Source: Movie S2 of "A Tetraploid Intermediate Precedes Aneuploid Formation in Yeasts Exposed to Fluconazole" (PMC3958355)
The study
The authors use flow cytometry and fluorescence microscopy to follow cell shape, nuclei, spindles and DNA content in Candida albicans, a normally diploid yeast, during exposure to fluconazole, and compare this with untreated cells.

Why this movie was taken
It is the no-drug control for time-lapse movies of fluconazole-exposed cells. The cell expresses Tub1-GFP (green, microtubules, used to follow the spindle) and Nop1-RFP (red, a nucleolar protein, used to follow the nucleolus). Left panel: transmitted-light view of cell shape (the paper says DIC was used to follow budding). Right panel: the two fluorescence channels merged, same field. Cells were held in a microfluidic chamber under flowing synthetic complete dextrose medium. The methods give five-plane z-stacks (500 nm steps) every 5 min; whether the movie's 34 frames keep every time point is not stated. No clock or scale bar is known for the movie.

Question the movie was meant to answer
In an untreated cell, how do cell shape, the spindle and the nucleolus change over time, and how are these changes timed relative to one another?

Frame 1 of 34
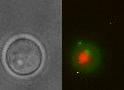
A single *Candida albicans* yeast cell is at rest between divisions, probably in G1: it is round, carries no visible bud, and holds one nucleolus and no spindle. A bud pointing straight up or down could be missed in this view.

In budding yeasts generally, the cell commits to a cycle by growing a bud. It duplicates the spindle pole body embedded in its nuclear envelope and builds a short spindle between the two poles. Mitosis is closed, so the spindle elongates inside an intact nucleus and pulls one chromosome set through the neck into the bud. The nucleolus, built on the rDNA repeats, is divided along with the chromosomes. Nop1-RFP, a protein of rRNA processing, therefore reports when nucleolar material separates, while Tub1-GFP reports the spindle's assembly, length and breakdown.

Here Nop1 forms one compact mass, so the nucleolus is undivided. Most Tub1 is spread as a dim haze through the cytoplasm, as expected of largely unpolymerised tubulin, with one faint focus at the nucleolar edge, probably the spindle pole body with short microtubules.

This drug-free cell sets the normal order and coupling of budding, spindle elongation and nucleolar division, against which fluconazole-treated cells can be judged.

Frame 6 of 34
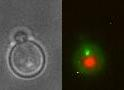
The cell has committed to a division cycle: it is growing a bud and organising its microtubules on the bud-facing side of the nucleus. A slight bump at the cortex by frame 3 is an obvious bud by frame 4 and about a third of the mother's width now. In budding yeasts, Cdc42 polarises actin and secretion to one cortical site, so growth there probably builds the bud while the mother stays round.

Tub1 gathers into a much brighter, compact focus at frame 3, about when the bump appears, and the focus stays bright. This probably reflects more polymerised tubulin at duplicating spindle poles or in a very short spindle, which cannot be resolved here. The focus now lies between the nucleolus and the bud, with a faint extension budward, perhaps astral microtubules helping orient the nucleus, although the cell may also have rolled.

Nop1 remains one mass in the mother, so budding and microtubule assembly precede nucleolar division.

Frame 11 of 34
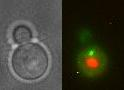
The cell is putting its growth into the bud while the nucleus stays undivided, probably in S phase or G2 through early mitosis, which these markers cannot separate. The bud widens steadily from about a third to about half of the mother's width, while the mother keeps its size despite focus changes that alter its outline. A dim Tub1 haze now fills the bud, as expected if cytoplasm with soluble tubulin flows through the open neck.

The bright Tub1 focus remains compact on the bud-facing side of the nucleolus and shows no sustained elongation. Any spindle is therefore still short; in budding yeasts it is held this way until chromosomes are replicated and attached to both poles. The focus stays opposite the nucleolus, which fits the usual yeast arrangement of rDNA lying away from the spindle pole body.

Nop1 becomes slightly oblong across the mother–bud axis, but stays one mass in the mother, so this is not segregation. Bud growth is well ahead of nuclear division.

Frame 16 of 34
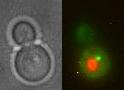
The cell keeps feeding growth into the bud while its nucleus waits undivided: the bud widens from about half to nearly two-thirds of the mother's width, and the mother's size barely changes. Nop1 stays a single mass in the mother, so neither spindle elongation nor nucleolar division has begun.

The Tub1 structure is mobile, however. It blurs and shifts to one side of the bud-facing region at frames 13–14, then is compact again on the other side at frames 15–16, now against the nucleolar edge. Astral microtubules pushing or pulling at the cortex probably swing the nucleus and its short spindle, as in other budding yeasts before anaphase. The blur is more likely movement out of focus than disassembly, because the bright focus returns. At frame 16 it looks slightly bar-like, perhaps a short spindle, but this is near the resolution limit.

The bud-facing position noted earlier was therefore not a fixed alignment.

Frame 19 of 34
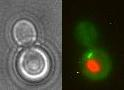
The cell now has a resolvable short spindle beside the neck, probably in metaphase or late pre-anaphase. Tub1 is a compact dot on the bud-facing side of the nucleolus at frame 17, then a distinct bar about a fifth of the mother's width at frame 18, and no longer at frame 19. The quick change from dot to bar could be real lengthening, a spindle turning from end-on to side-on, or both; the lack of further growth argues against anaphase having begun.

The spindle is also reorienting. It lies roughly across the mother–bud axis at frame 18, then tilts so one end points nearer the neck, though still oblique. Astral microtubules pulling at the bud or neck cortex are the probable cause, as in other budding yeasts, where alignment ensures one pole enters the bud.

Nop1 remains one slightly elongated mass in the mother, and the bud is about two-thirds of the mother's width: spindle assembly precedes nucleolar division.

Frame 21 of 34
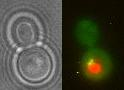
The cell is still holding its spindle short before anaphase, and the spindle keeps swinging instead of settling into alignment. The Tub1 bar turns back nearly across the mother–bud axis at frame 20, then tilts obliquely again at frame 21 without lengthening. The tilt toward the neck at frame 19 was therefore one swing, not steady alignment. Astral microtubules catching and releasing the cortex probably drive this.

By frame 21 the spindle has also drawn back from the neck and overlaps the nucleolar edge. The nucleus may have rotated or slid inward, bringing nucleolus and spindle into the same line of sight. Nop1 looks rounder, with a faint signal around it that could be nucleoplasmic Nop1 or out-of-focus light. It remains one mass in the mother, so nucleolar division has not begun.

The bud meanwhile keeps growing: it reaches about three-quarters of the mother's width, and its length increases too, so it is now slightly longer than wide. Growth therefore continues while the nucleus waits. The line across the neck at frame 21 appears with a focus change and is not evidence of a septum.

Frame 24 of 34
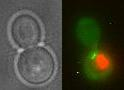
The nucleus is still being turned and shifted in the mother, and by frame 24 its short spindle is back near the neck, still in a pre-anaphase state. The Tub1 bar lies over the nucleolus at frame 22, shortens to a bright, compact spot at its edge at frame 23, then reappears as a thin oblique bar clear of Nop1. The spot is probably the spindle seen more nearly end-on, since the bar returns at about its former length; collapse and reassembly is less likely.

A faint Tub1 trace runs from the bar toward the neck at frame 24. It may be an astral microtubule reaching the bud, where cortical pulling could draw the nucleus neckward.

Nop1 has moved to the side of the mother and looks larger and slightly irregular, but remains one mass. Rotation would carry nucleolus and spindle apart in this view, so their separation is not segregation. The bud holds no nucleolar signal; it is still growing, is now about four-fifths of the mother's width, and is ovoid, nearly as long as the mother is wide.

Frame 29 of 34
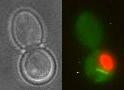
The cell swings its nucleus round in the mother, carrying the spindle from the neck side of the nucleolus to the far side, and the spindle is probably starting to elongate. Tub1 forms a short bar near the neck at frame 25, is lost at frame 26 (more likely out of focus than disassembled) and returns there at frame 27. By frame 28 the bar overlaps the nucleolus's far edge, with Nop1 shifted neckward. Astral microtubules probably turn the nucleus. Small Tub1 patches near the mother's far cortex at frames 26 and 29 could belong to that array or be free cytoplasmic microtubules, which *C. albicans* also has (PMC11423813).

At frame 29 the bar is dimmer and about a third of the mother's width, longer than in any earlier view from any angle. Tilt alone therefore explains it poorly, and early anaphase is likelier. It still lies obliquely, about 50° off the mother–bud axis, with neither pole in the neck.

Nop1 remains one mass in the mother. The bud still lacks a nucleolus; it has widened little, to about 0.85 of the mother's width, but has lengthened by about a fifth and is now longer than the mother. Growth is now mostly along the bud's length.

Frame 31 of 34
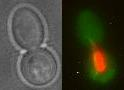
The cell has probably entered anaphase: its spindle lengthens and swings into line with the mother–bud axis, and the nucleolus stretches with it. The Tub1 bar, about a third of the mother's width at frame 29, spans roughly half at frame 30, with faint bent tips, probably astral microtubules, toward the neck and the far cortex. It lies about 50° off the axis at frame 29, 30° at frame 30 and 15° at frame 31, so alignment and elongation occur together.

By frame 31 Tub1 runs along the nucleolus, from a small spot near its far end, perhaps the mother-side pole, to a thin trace crossing the neck into the bud. That trace could be an astral microtubule pulling on the bud cortex or the spindle itself, so pole entry is not proven.

Nop1 changes from an oval to a wedge along the spindle, then a rod nearly twice as long as wide whose tip nears the neck. The rDNA is probably being drawn out with the elongating nucleus, but Nop1 remains one mass, so nucleolar division follows spindle elongation. The bud no longer widens but still lengthens slightly, so growth at its tip is slowing rather than finished.

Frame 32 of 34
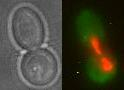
The cell is now dividing its nucleolus across the neck, which confirms the anaphase inferred at frame 31. Within one frame, the single Nop1 rod becomes two masses: a narrow one passing through the neck, with most of its length already in the bud, and a broader one in the mother, shifted toward her side cortex. This is the first Nop1 signal in the bud, so part of the nucleus has entered it.

A thin, dim Tub1 line runs along the bud-side mass, through the neck and toward the mother's mass, in line with both. It is probably the elongated spindle; in *C. albicans* the spindle stains weakly from anaphase, when few kinetochore microtubules remain (PMC11423813). Its ends are not resolved, so its full length is uncertain, and a small Tub1 spot in the bud, to one side of the line, may be a pole or astral microtubules. Elongation inside the closed nucleus probably pulls the rDNA apart along this line. Only a faint Nop1 haze joins the masses, which could be a thin nucleolar bridge or out-of-focus light, so complete separation is not shown.

The bud shows no clear growth, so nucleolar division comes after most bud growth and soon after spindle elongation.

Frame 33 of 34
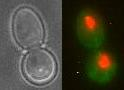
The cell has finished dividing its nucleolus and has probably left anaphase, with one nucleolus now in each half. The bud's Nop1 mass has moved from the neck deep into the distal bud within one frame, and the mother's mass has shifted slightly neckward. The distance between them nearly doubles, to slightly more than the mother's width, with no Nop1 bridge visible. Both masses are compact and similar in size, as expected if the stretched rDNA recoiled and was shared roughly equally.

Such fast separation is probably driven by a fully elongated spindle, but the Tub1 line that crossed the neck one frame earlier is gone. The spindle has probably disassembled, as in other yeasts at mitotic exit, returning tubulin to the haze in both compartments; a thin or out-of-focus spindle could still be missed. A small Tub1 spot lies at the distal edge of the bud's nucleolus, where the leading spindle pole would be expected. A fainter spot on the neck-facing edge of the mother's nucleolus may be a pole or a remnant of the spindle.

The haze is weak at the neck, but this does not establish a septum or cytokinesis. The bud shows no clear growth.

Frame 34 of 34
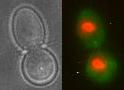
The two daughter nuclei now behave as separate units, and the cell looks settled after mitosis. Each compartment keeps one compact Nop1 mass of similar size, and still no Tub1 bar links them. A second frame without a spindle strengthens the reading that it disassembled at mitotic exit.

Both nucleoli turn from lying roughly along the mother–bud axis to lying across it, and shift slightly inward from their outer positions. The nuclei are probably relaxing and rotating once spindle tension is gone. Tub1 haze fills both halves, consistent with released tubulin. A faint Tub1 spot in the bud near the neck could be a spindle pole or residual microtubules, but is too weak to identify.

Mother and bud remain attached, with Tub1 haze low at the neck; cytokinesis is not shown, and neither half has a visible new bud. In this untreated cell, one bud nearly completes growth before the spindle elongates, and nucleolar division follows promptly, giving one nucleolus to each half.

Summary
This *Candida albicans* cell completes one nuclear division by coordinating bud growth, spindle behaviour and nucleolar division. Times are frame numbers; each interval is 5 min only if every time point was kept. The mother starts unbudded with one nucleolus (frame 1). A bump appears by frame 3, as Tub1 gathers into a bright focus, probably spindle poles or a very short spindle. The bud enlarges while the mother changes little, first widening, then mainly lengthening until it is about 1.3 times as long as the mother is wide. A short spindle bar is resolvable by frame 18 and swings repeatedly, probably moved by astral microtubules. It lengthens from about frame 29, clearly at frame 30, and Nop1 is stretched toward the neck by frame 31. At frame 32 Nop1 becomes two masses, with a thin Tub1 line, probably the spindle, through the neck. At frame 33 the masses are widely separated. No spindle links them at frames 33–34, so it has probably disassembled. In budding yeasts generally, spindle elongation inside an intact nucleus sends one chromosome set into the bud; here the chromosomes are unlabelled, and nucleoli stand in for them. In *C. albicans* the nucleolus segregates alongside bulk chromatin (PMC11423813).

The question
The movie answers this partly: clearly for order, less so for exact timing. One bud forms (frames 3–4) and does most of its growing before the nucleus divides: it has about seven-eighths of its final length at frame 28 and is nearly full-sized by frame 31. Tub1 focuses at about bud emergence, becomes a short bar by frame 18, and elongates at frames 29–30. Nop1 stretches at frame 31, divides at frame 32, and occupies both halves at frame 33. Spindle elongation and nucleolar separation thus take about four intervals, roughly 20 min at 5 min each. The visible short bar waits about 11 intervals (55 min) before that, and the Tub1 focus about 26 (130 min). Other work found about 80 min from spindle formation to anaphase in wild-type *C. albicans* (PMC6854041), which falls between these bounds. Initial spindle assembly, the moment a pole enters the bud, and the course of spindle breakdown between frames 32 and 33 are unresolved. Cytokinesis is not shown, and one cell cannot show variability.

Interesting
1. The short spindle swings without settling (frames 18–28), even reaching the nucleolus's far side, yet goes from about 50° to 15° off the mother–bud axis between frames 29 and 31 as it elongates. Alignment may therefore come with anaphase rather than before it. Another budding yeast, *Ogataea polymorpha*, corrects alignment around the time of spindle elongation (PMC5626484), and the pre-anaphase nucleus of *C. albicans* is known to lie away from the neck (PMC11423813). Confidence is moderate, because tilt and focus mimic turning. Faster 3D imaging of a spindle-pole marker, with and without dynein, would test this.

2. The bud is nearly round at frame 16 (length/width about 1.1), ovoid by frame 24 (1.2) and longer by frame 31 (1.5). Its width nearly levels off from about frame 26 while its length keeps rising. Late growth may be directed toward the tip. The shape change is fairly certain; its cause is not, since a tilting bud could look similar. Pulse-labelling new wall and imaging a polarity marker such as Cdc42 or Spa2 would test it.

3. The Nop1 area grows steadily, not only late: it nearly doubles by frame 16 and is almost three times its starting value by frames 29–31. Each daughter mass at frame 34 is still about 1.7–2 times the original. The nucleolus may thus enlarge throughout bud growth, before dividing. The trend is clear, but its size is not: Nop1 reaches the display limit from frame 4, which inflates apparent area, and reporter build-up could contribute. Calibrated 3D Nop1 intensity in many cells would test it.

